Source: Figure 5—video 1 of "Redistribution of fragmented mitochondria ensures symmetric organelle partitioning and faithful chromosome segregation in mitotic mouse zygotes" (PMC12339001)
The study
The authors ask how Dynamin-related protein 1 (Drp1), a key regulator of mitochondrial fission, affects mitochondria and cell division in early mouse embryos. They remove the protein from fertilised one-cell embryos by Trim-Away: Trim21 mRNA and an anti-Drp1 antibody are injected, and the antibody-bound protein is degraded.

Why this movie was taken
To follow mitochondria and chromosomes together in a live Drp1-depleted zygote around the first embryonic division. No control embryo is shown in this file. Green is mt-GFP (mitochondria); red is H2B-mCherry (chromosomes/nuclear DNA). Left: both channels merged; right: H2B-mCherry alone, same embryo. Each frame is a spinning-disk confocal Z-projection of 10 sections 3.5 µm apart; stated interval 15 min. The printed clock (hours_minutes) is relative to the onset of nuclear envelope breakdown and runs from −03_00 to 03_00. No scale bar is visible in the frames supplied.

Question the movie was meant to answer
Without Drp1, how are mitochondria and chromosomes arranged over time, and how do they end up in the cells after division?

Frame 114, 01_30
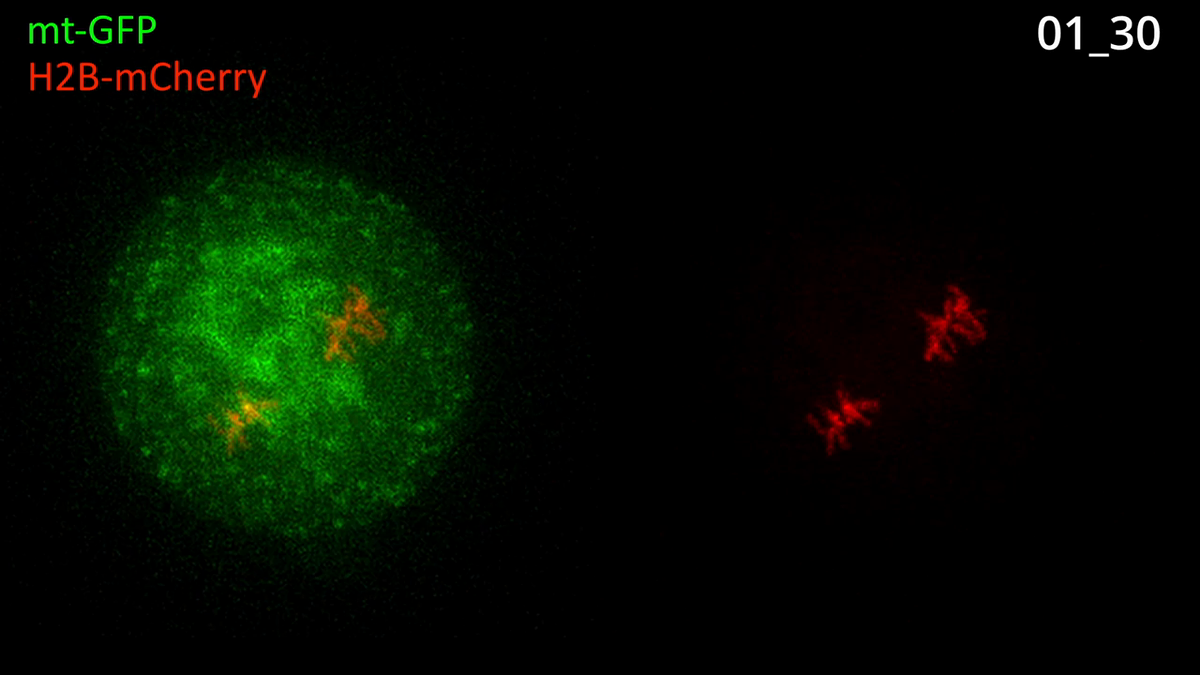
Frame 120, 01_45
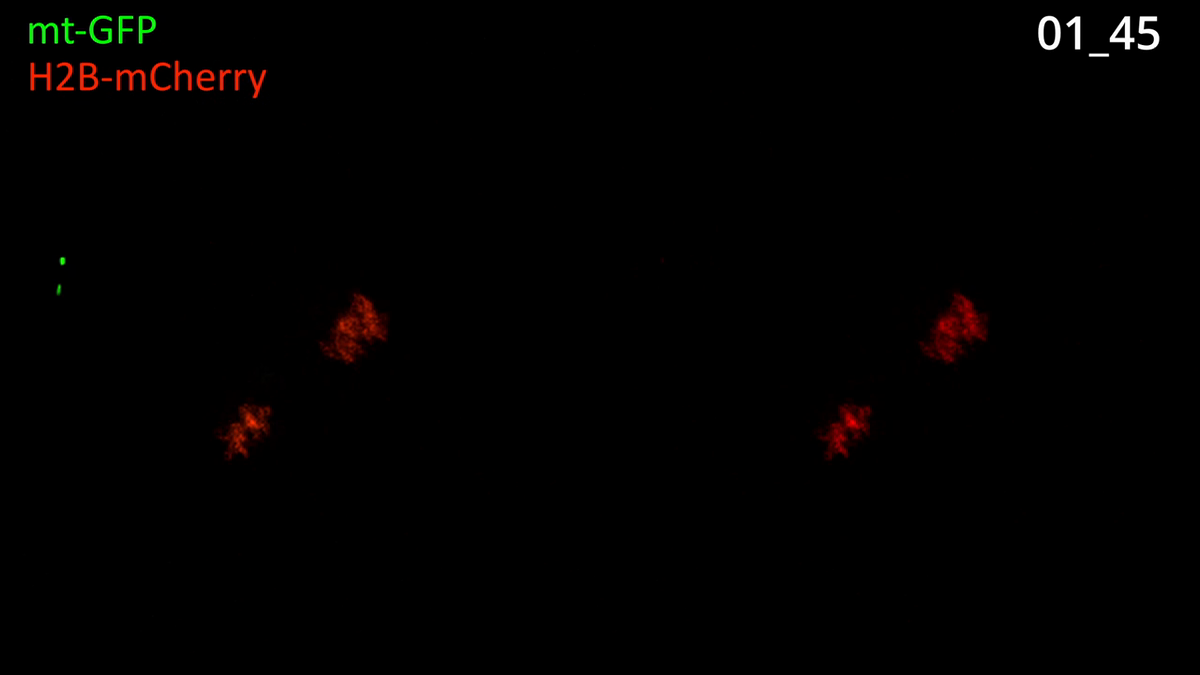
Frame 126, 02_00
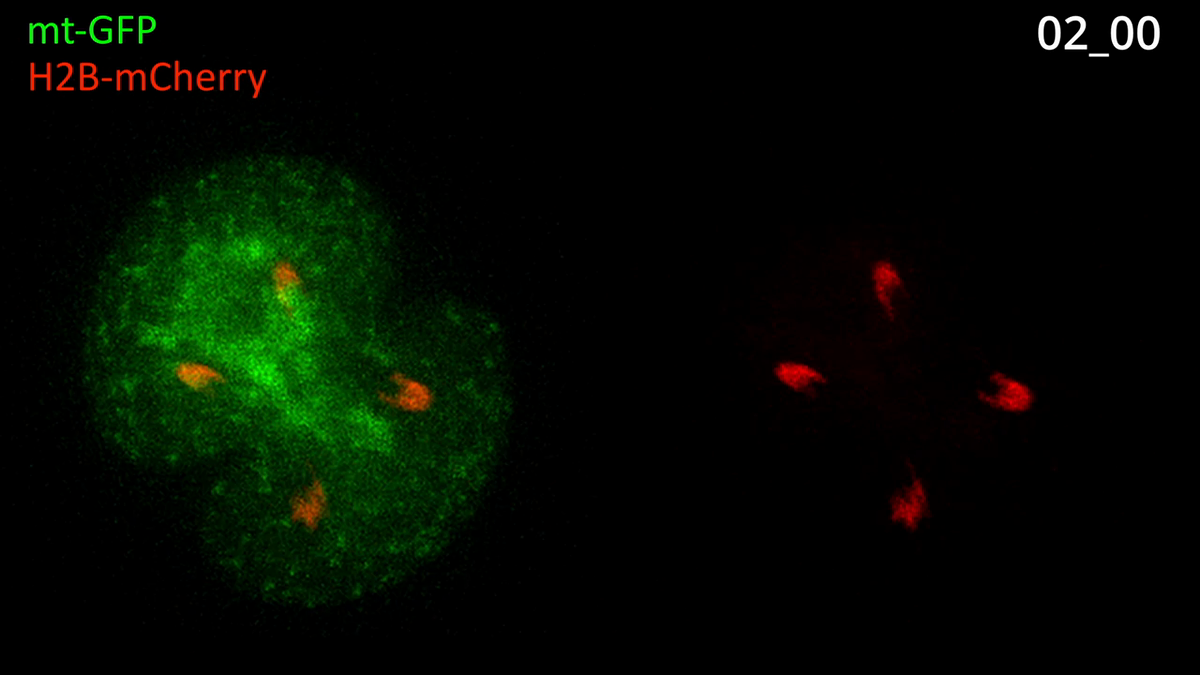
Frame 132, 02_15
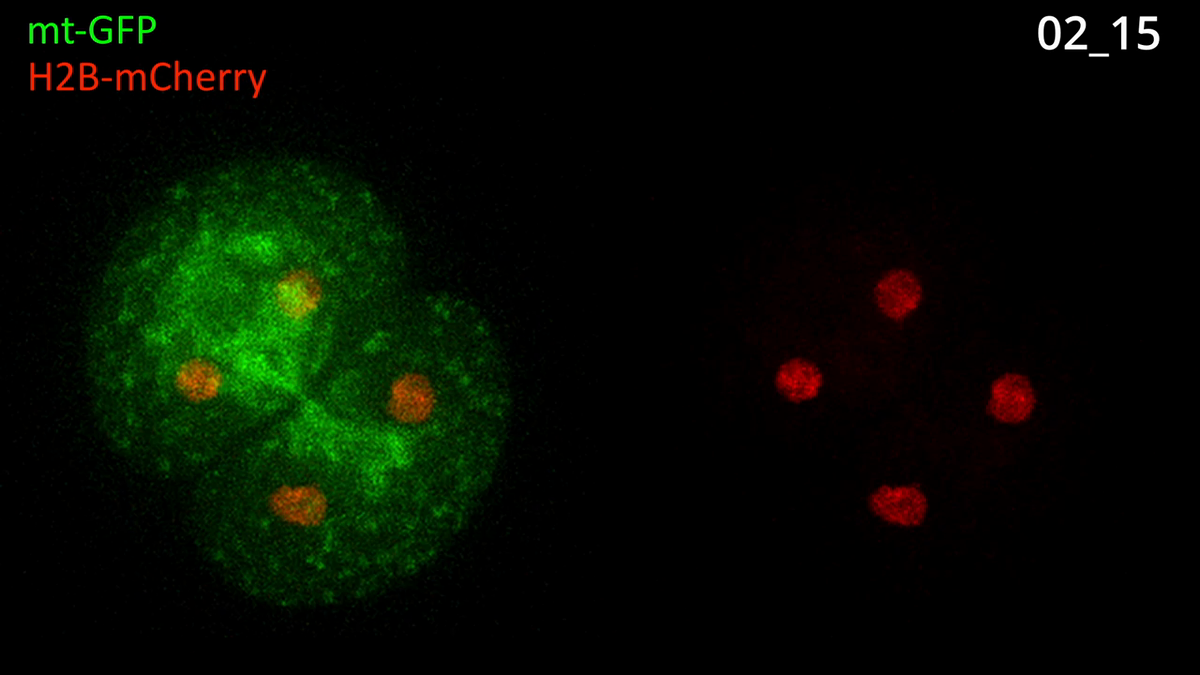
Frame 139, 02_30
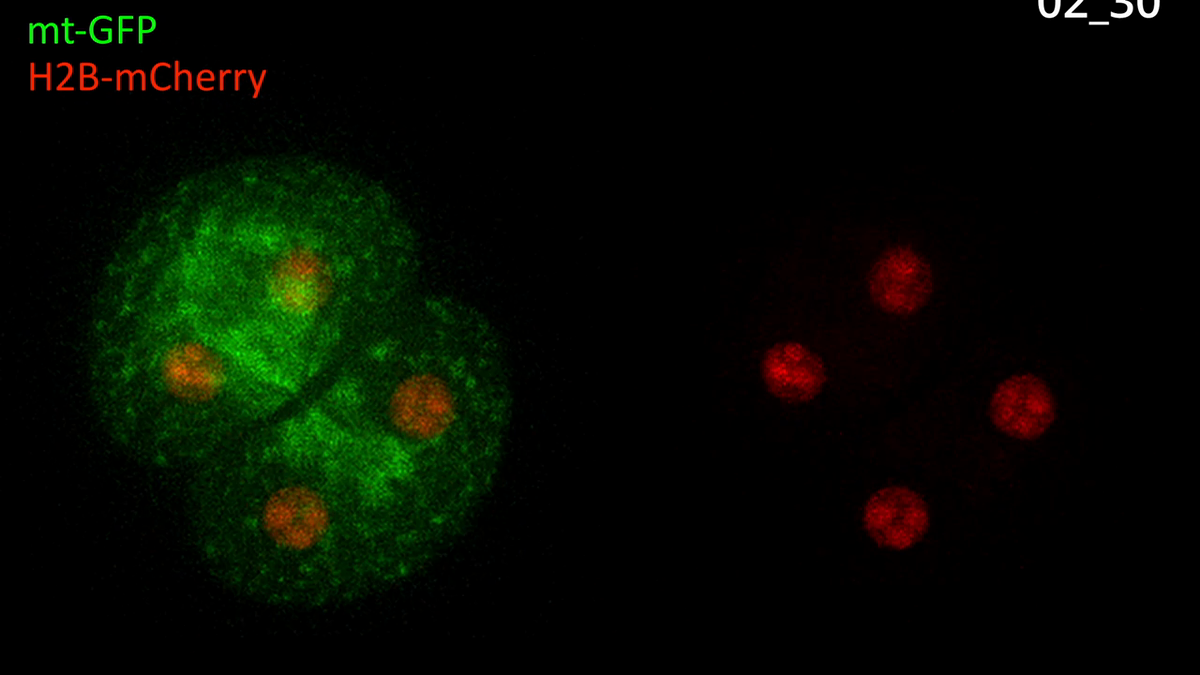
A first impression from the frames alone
The furrow closes between the two presumed midzones, inside the mitochondrial aggregate and not on either midzone. Seen: each sister pair has its own midpoint, one on each side of the cell centre. At 02_15 the furrow narrows to a point roughly midway between these midpoints, where the mitochondria are pinched last. Inference: the ring must have swept both midzones inward into one bridge, or cut past them, with mitochondria trapped at the closing point. Normal zygotes have two adjacent spindles and so effectively one midzone, and the notes do not address what becomes of two distant ones. The result could be a double midbody, delayed abscission, or mitochondria caught in the bridge.

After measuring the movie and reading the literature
One furrow closes between two separate spindles
In one Drp1-depleted mouse zygote (1 of the 3 split-chromosome zygotes shown) a single furrow closes halfway between two separate chromosome divisions, briefly pinching mitochondria; what happens to the two unlabelled spindle middles is untested.

The decisive tests cannot be run here: no tubulin or midbody label exists, sampling is 15 min, and the movie is a projection. The fate of the two midzones is therefore untested. 

What is seen is a geometry. A mouse zygote normally aligns two parental spindles side by side, so one furrow serves both. In this Drp1-depleted embryo the chromosome sets divide apart, with mitochondria between them. After anaphase there are five distinct images. Sister pairs are secure, since their midpoints lie about 14 px from the metaphase plates. The midpoints are 139-154 px apart. At 02_15 the last mitochondrial bridge lies at fraction 0.50 between them, 71 px from each, roughly 16 um by Fig 5A's bar. So one furrow closes between the sister midpoints. Whether it misses the midzones is another matter, as late spindles can bend.

This is 1 of 3 split-chromosome zygotes in the movies opened. The other two, in Fig 5-video 2, make successive or multiple furrows and three or four transient cells. The remaining movies have one chromosome array or no chromosome label.

Chromosome shape gives a weak hint. At 02_00 three of four masses trail a tip toward the coming closure point rather than the sister, at 13 of 13 thresholds. The fourth is undecided (9 of 13 by tip, 7 of 13 by axis), and the bottom mass's axis is 32 degrees off. The same measure in the control follows plate edges, 54-71 degrees from the sister, so it is not a calibrated readout of spindle bending. Inward bending of both spindles is plausible, about even odds; cutting past them, flow or splaying poles remain possible.

The suggested consequences find little support. The bridge is gone by 02_30 and absent to 03_00; later failure is untested, and midbodies cannot be counted. Mitochondria at the closing neck are ordinary: they appear in the control and in HeLa cells.

The source paper shows this embryo in Fig 5A but omits 2:15, quantifies the outcome classes in Fig 5E, and shows multi-furrow cases in its supplement. It says nothing of midzones in the passages searched. Unaligned dual spindles giving binucleate cells or multiple furrows are known in mouse and cow, and furrows joining into a ring are known in multinucleate Dictyostelium. One ring around two spindles has to close somewhere central, so the result is largely expected. What is left as new is the measured closure position in one embryo and a testable question: are both midzones gathered into one bridge? Tubulin and a midbody marker imaged every 1-2 min would decide.

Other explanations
(a) The ring cuts past or through weak midzones: geometry fits equally; nothing excludes it; about 0.25. (b) Tips shaped by cytoplasmic flow, splaying poles or plate tilt, with midzone fate unknown: supported by the uncalibrated control; about 0.25 as the whole account, overlapping with (a). (c) Late spindles curve, so the sister midpoint is a poor proxy for the midzone: a valid caution that weakens the title's 'not on either midzone'. (d) Wrong sister pairing: rejected by plate positions. (e) Closure really on one midzone, hidden by projection: needs a 71-px lateral shift of one midzone only; about 0.05, not excluded. (f) Lasting trapped mitochondria or reopening: not seen to 03_00; abscission and later failure untested. (g) Mitochondria at the closing furrow as special to Drp1 loss: rejected, since the control neck also holds mitochondria, the paper says the furrow constricts the mitochondrial ring, and HeLa cells enrich mitochondria there.

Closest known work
Nearest: PMC12339001 (source, opened in passages): same embryo and outcome, separated spindles then binucleate two-cell embryos; left over is only the closure position and tip direction. PMC8563290 (bovine dual spindles, opened in passages): cites Reichmann 2018 that unaligned mouse dual spindles give binucleate blastomeres or 3-4 cells; its own zygote with spindles over 50 um apart made multiple furrows and failed cytokinesis; no single central closure in passages read. PMC9528162 (bovine multipolar division, opened in passages): two private spindles, genomes mis-sorted; different outcome. PMC7349700 (multinucleate Dictyostelium, opened in passages): unilateral furrows join into rings, final abscission independent of initial furrow direction; same principle, different organism and furrow origin. PMC3749163 (HeLa, opened in passages): mitochondria at the furrow until the end of cytokinesis, also in multipolar divisions. PMC9016623: abstract only. Reichmann 2018 itself was not opened.

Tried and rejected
My first version said all four tips aim at the centre (one threshold); the 13-threshold scan reduced this to 3 of 4. The control version of the tip test does not recover the sister direction, so the tips are suggestive only. Neck width by thresholding failed because daughters overlap. Automatic peak picking on the green ratio chose cell edges at several times, including 02_15, so the closure was read from raw profiles. A 12-px box at the closure point was contaminated by nearby aggregates (maximum still 148 at 02_30). The tip test in Fig 5-video 2 A failed: arrowheads segmented with nuclei, one mass not visible, pairing ambiguous. Literature searches for merged midzones or two midbodies gave no direct match.

